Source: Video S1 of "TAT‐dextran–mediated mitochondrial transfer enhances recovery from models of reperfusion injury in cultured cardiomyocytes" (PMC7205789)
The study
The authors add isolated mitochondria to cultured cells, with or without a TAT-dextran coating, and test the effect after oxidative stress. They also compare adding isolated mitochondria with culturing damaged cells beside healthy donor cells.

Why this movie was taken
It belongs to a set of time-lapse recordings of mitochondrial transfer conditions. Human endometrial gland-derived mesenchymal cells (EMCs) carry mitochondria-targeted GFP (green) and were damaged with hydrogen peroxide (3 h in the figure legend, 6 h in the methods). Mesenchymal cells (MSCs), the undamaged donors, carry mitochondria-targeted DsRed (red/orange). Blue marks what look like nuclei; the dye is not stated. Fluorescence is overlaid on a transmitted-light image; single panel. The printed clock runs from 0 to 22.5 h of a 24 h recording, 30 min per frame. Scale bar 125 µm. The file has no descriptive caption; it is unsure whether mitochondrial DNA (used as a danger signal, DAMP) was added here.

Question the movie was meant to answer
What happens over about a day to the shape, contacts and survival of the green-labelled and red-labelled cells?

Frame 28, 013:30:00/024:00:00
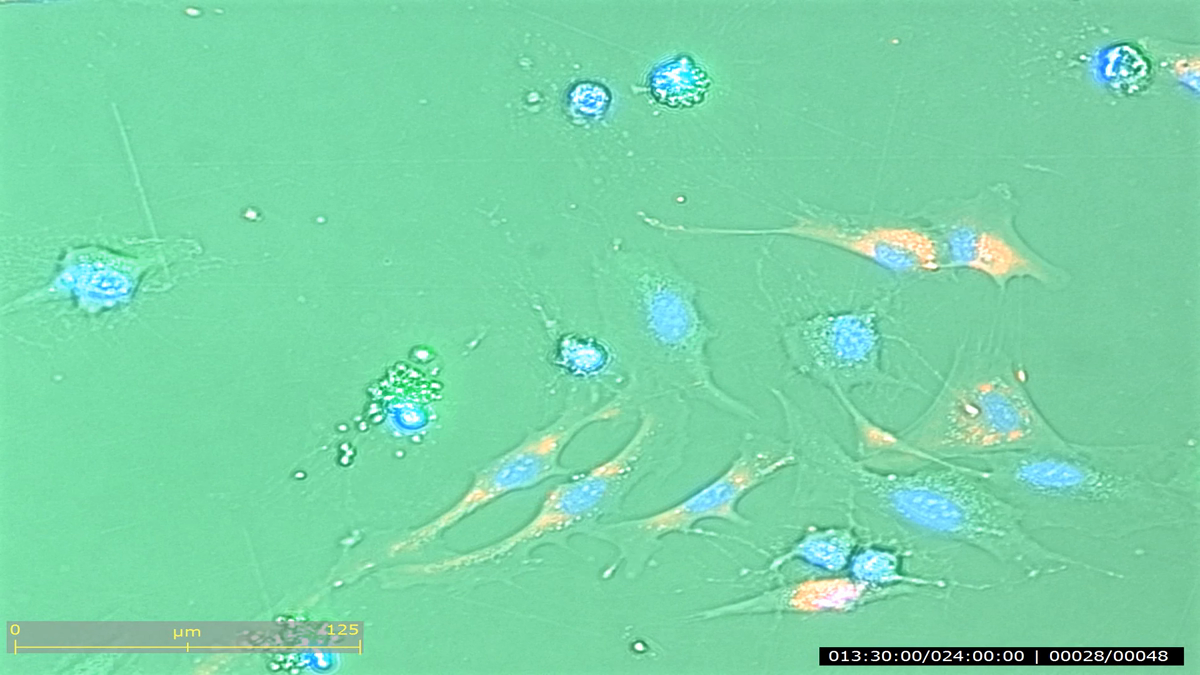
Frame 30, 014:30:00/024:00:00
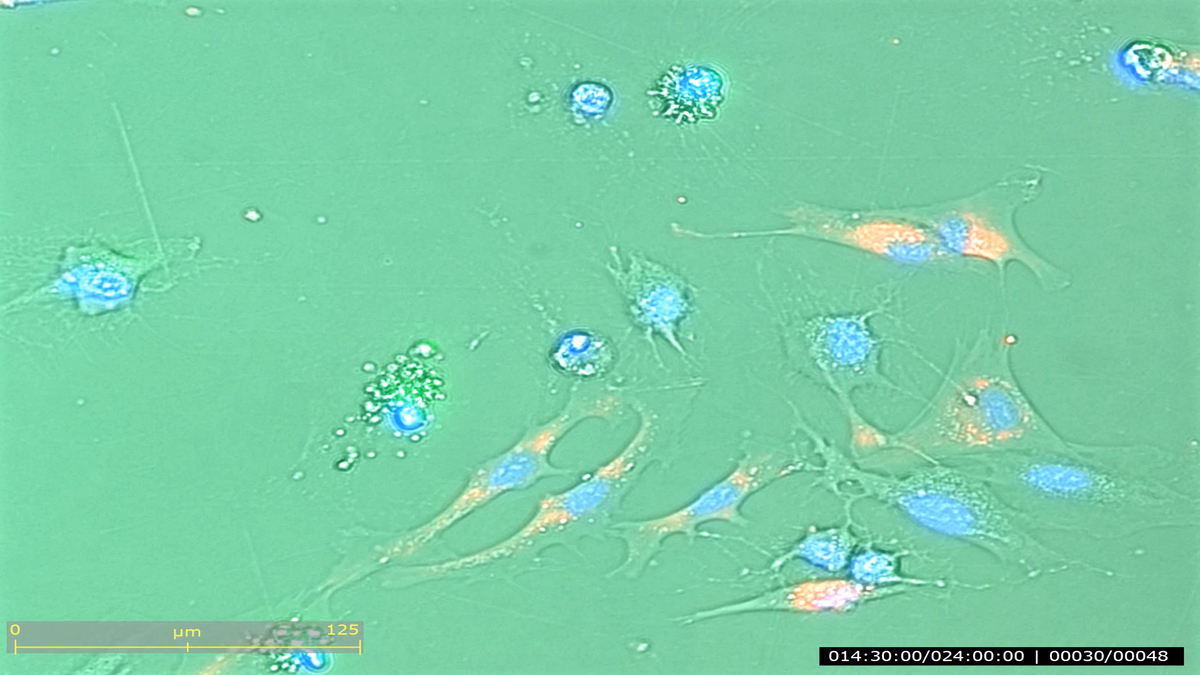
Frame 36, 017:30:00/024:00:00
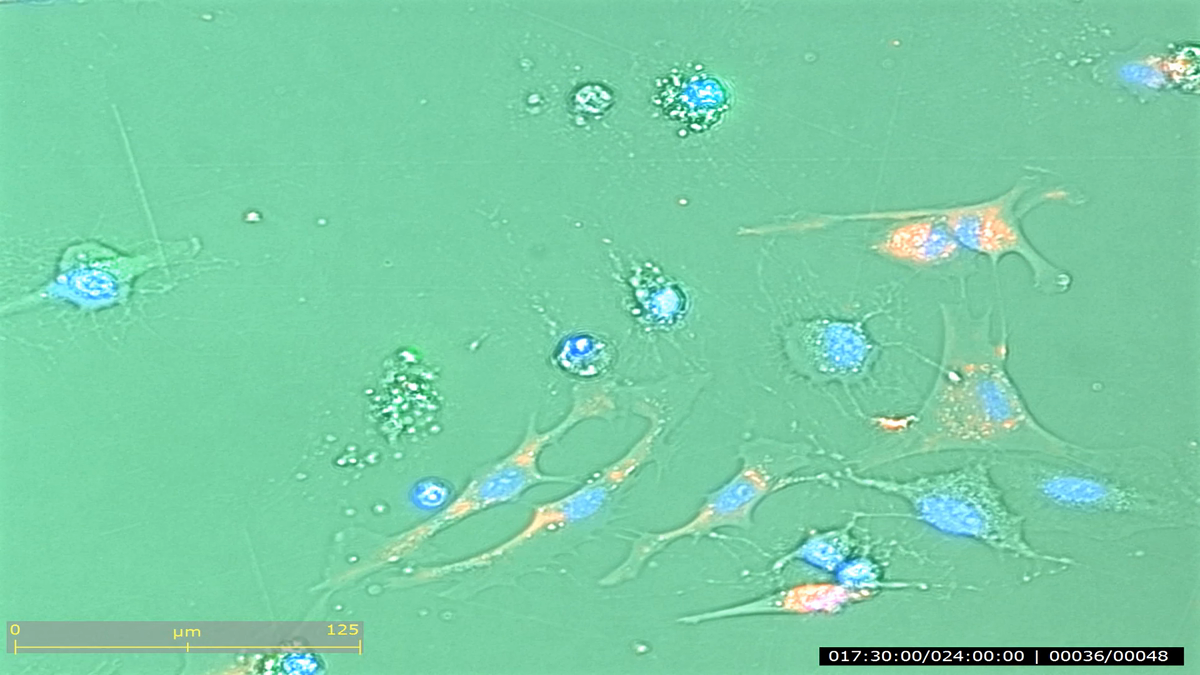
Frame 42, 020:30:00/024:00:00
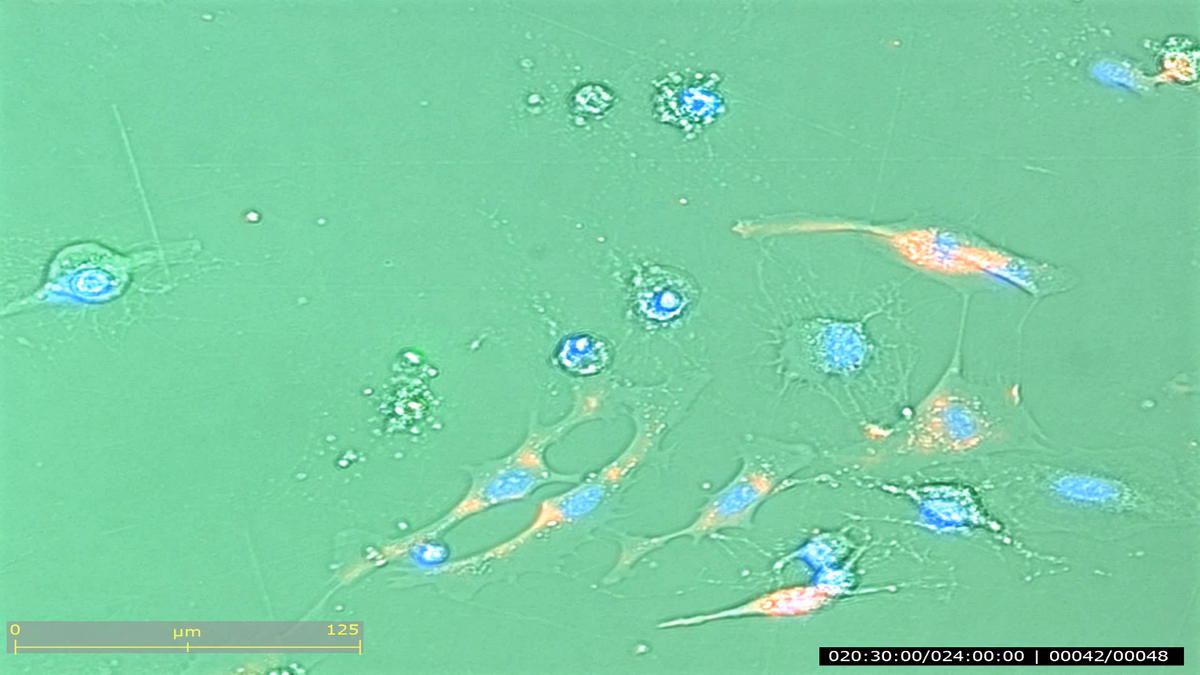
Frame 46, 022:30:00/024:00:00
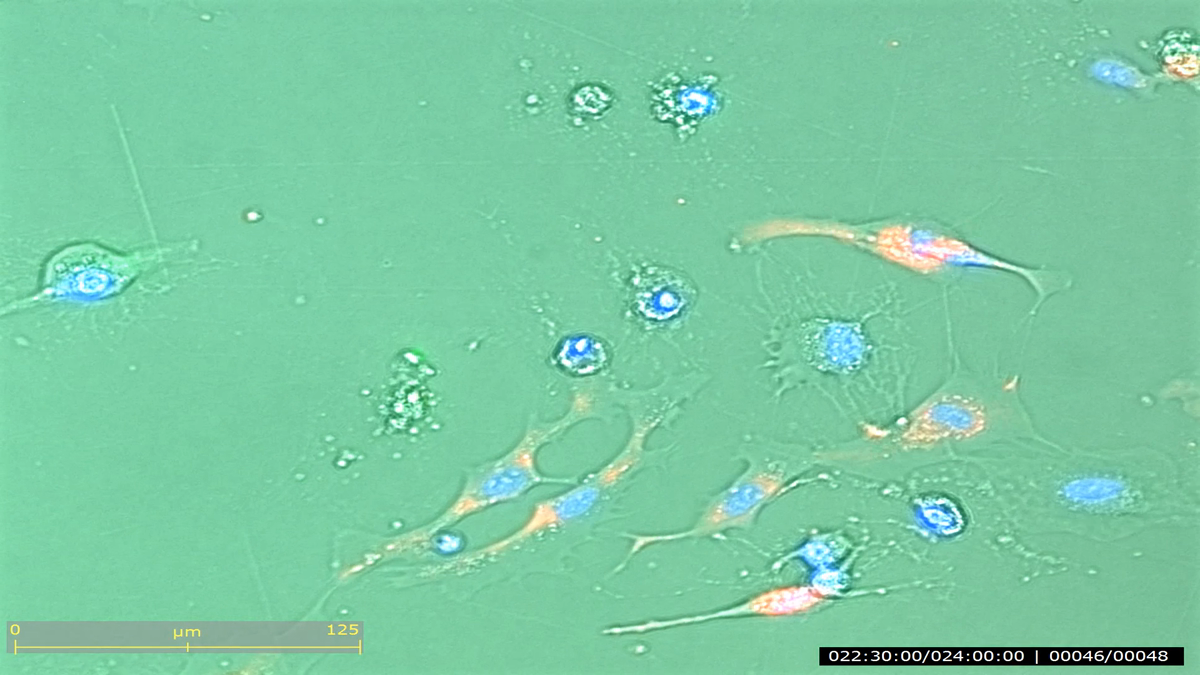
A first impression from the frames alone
A compact DsRed body leaves the spindle donor's body and sits for hours on a donor-to-donor strand. Seen: by about 11.5-12 h a small, very bright DsRed body stands out at the donor's edge. Between 14 and 14.5 h it shifts roughly 9 µm toward the upper donors and rounds up, while the donor nucleus hardly moves. It then stays on or beside a fine strand, separate from the granular network, until 22.5 h. The notes followed only the other strand and reported no DsRed on it. Established: cargo bulges in nanotubes and migrasomes on retraction fibres can both hold mitochondria. Inference: this could be mitochondrial cargo loaded onto a bridge, or damaged mitochondria being discarded. Its later standstill favours a stuck or shed body over steady delivery. If real, exchange between donors may be easier to see here than donor-to-EMC transfer.

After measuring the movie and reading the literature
Mitochondria-labelled blob rides a donor cell's retracting edge
In one stem cell, a small lump of labelled material appears at the edge as the cell parts from its neighbour, moves out and back with that edge over about ten hours and does not cross; three similar lumps form on withdrawn donor processes in two sister movies.

This is one body in one donor cell. What could not be tested comes first: the cell margin was judged by eye, and no membrane, potential or migrasome marker exists, so the mechanism is inferred.

The body is real. In frame 24 (11.5 h) the spindle donor's mitochondrial cluster reaches its upper right edge; by frame 25 a compact red, refractile spot sits outside it and is found in all 22 remaining frames. It is redder than two refractile controls, though the nearest control is not free of red. Its total red signal holds, while its peak falls and its area grows. Jitter is too small to explain its movements.

The story changes, however. At frames 23-26 the spindle donor and upper donors share a broad contact that narrows; by frame 27 only fine fibres remain. The body appears just before. From frame 27 to 30 it moves about 20 um toward the upper donors; the reader's 9 um step is one part of this. For about two frames it sits beyond the visible margin, on the fibre. It does not then stand still: between frames 31 and 43 it travels about 19 um back, as the cell corner withdraws. No red is measurable on the fibre in eight of eight frames tested. It never reaches the upper donors.

I favour a bleb or swelling of labelled material on a tethered cell edge, at about 70%. Delivery through a bridge is not supported, but the short run ahead of the margin is compatible with active movement. A left-right offset between red and white parts (14 of 14 frames) leaves stuck debris open. "Stuck" fits the reader's second idea; "shed" does not by 22.5 h. Damage and disposal are untested.

Two of three sister movies show three related events, found by eye: beads on a withdrawing process and a freed tip in Video S2, and a collapsed strand in Video S3. None had a visible partner cell at the far end, so a bridge is not required. Video S4 has no donors.

The source paper uses Video S1 only for bursting EMCs; the body is visible but unmarked in Fig. 4B. The nearest paper opened, PMC4598952, already shows mitochondria entering MSC edge blebs; only the setting is new. PMC9926842 found no mitochondria in MSC migrasomes, but these bodies are not shown to be migrasomes. The modest use is a caution, by inference: detached red donor material might enter counts of DsRed-positive EMCs without a nanotube.

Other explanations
1. Mitochondrial cargo on a donor-donor nanotube, stalled: about 8%. For: advance of about 20 um along a strand reaching the upper donor, ahead of the margin in frames 29-31. Against: it reverses about 19 um, no red ahead of it in 8 of 8 frames, never arrives.
2. Selective disposal of damaged mitochondria in a migrasome (mitocytosis): about 12%. For: retraction fibre, compact red body, stressed neighbours. Against: apparent 3.5-5 um exceeds the 0.5-3 um quoted for migrasomes, though blur inflates it; still on the cell edge at 22.5 h. Selectivity and damage untested.
3. Debris or autofluorescence stuck to the margin: about 8%. For: strongly refractile; red offset from the white core in 14 of 14 frames; a white EMC tip also reads 32-39. Against: redder than two refractile controls, emerges from a red cluster. Channel registration or a time gap between channels could give the offset, but the test was inconclusive.
4. Body came from the upper donor: about 2%. Red is continuous with the spindle donor's own cluster in frame 24.

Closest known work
Nearest: PMC4598952 (opened, passages): human MSCs move labelled mitochondria in LC3 vesicles to outward budding plasma-membrane blebs, taken up by macrophages. Same: labelled mitochondrial material at an MSC edge bleb. Left as new here: only the setting (a parting donor-donor contact, a blob carried on a tethered corner); no LC3, no uptake shown.
PMC9926842 (opened, passages): MSCs make migrasomes by membrane retraction as well as migration; some detach. They report mitochondria absent from them, native or stressed. Our bodies carry mito-DsRed colour but are not shown to be migrasomes, so this is a difference, not a contradiction.
PMC9023195 (review opened, passages): mitocytosis and the 0.5-3 um size.
PMC11218273 (opened, passages): homotypic mitochondrial donation between MSCs by nanotubes is already claimed.
PMC11127344 (listing only, not opened): review of transfer routes including extrusion and migrasomes.

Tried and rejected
Drift or jitter as the cause of movement: rejected, too small. Refractile brightness leaking into red: reduced but not fully excluded, since non-red controls also read above zero and two control peaks (75, 108) overlap the body. Red along the strand: none in 8 of 8 frames; this bounds displayed signal only, and a single dim mitochondrion could be below display. Floating-speck controls in a check were misplaced and are not used. Channel-offset test: inconclusive; body -0.7 to -3.6 px, S2 bodies vary, and the tail-fragment comparison (-6 px) sat on an unverified position and is not used. Not run: independent margin tracking, a count of all donors, strand test in frames 41-46. Also seen: a red tail cut off from the lower right donor (frames 22-36) that rounds up beside the spindle donor.

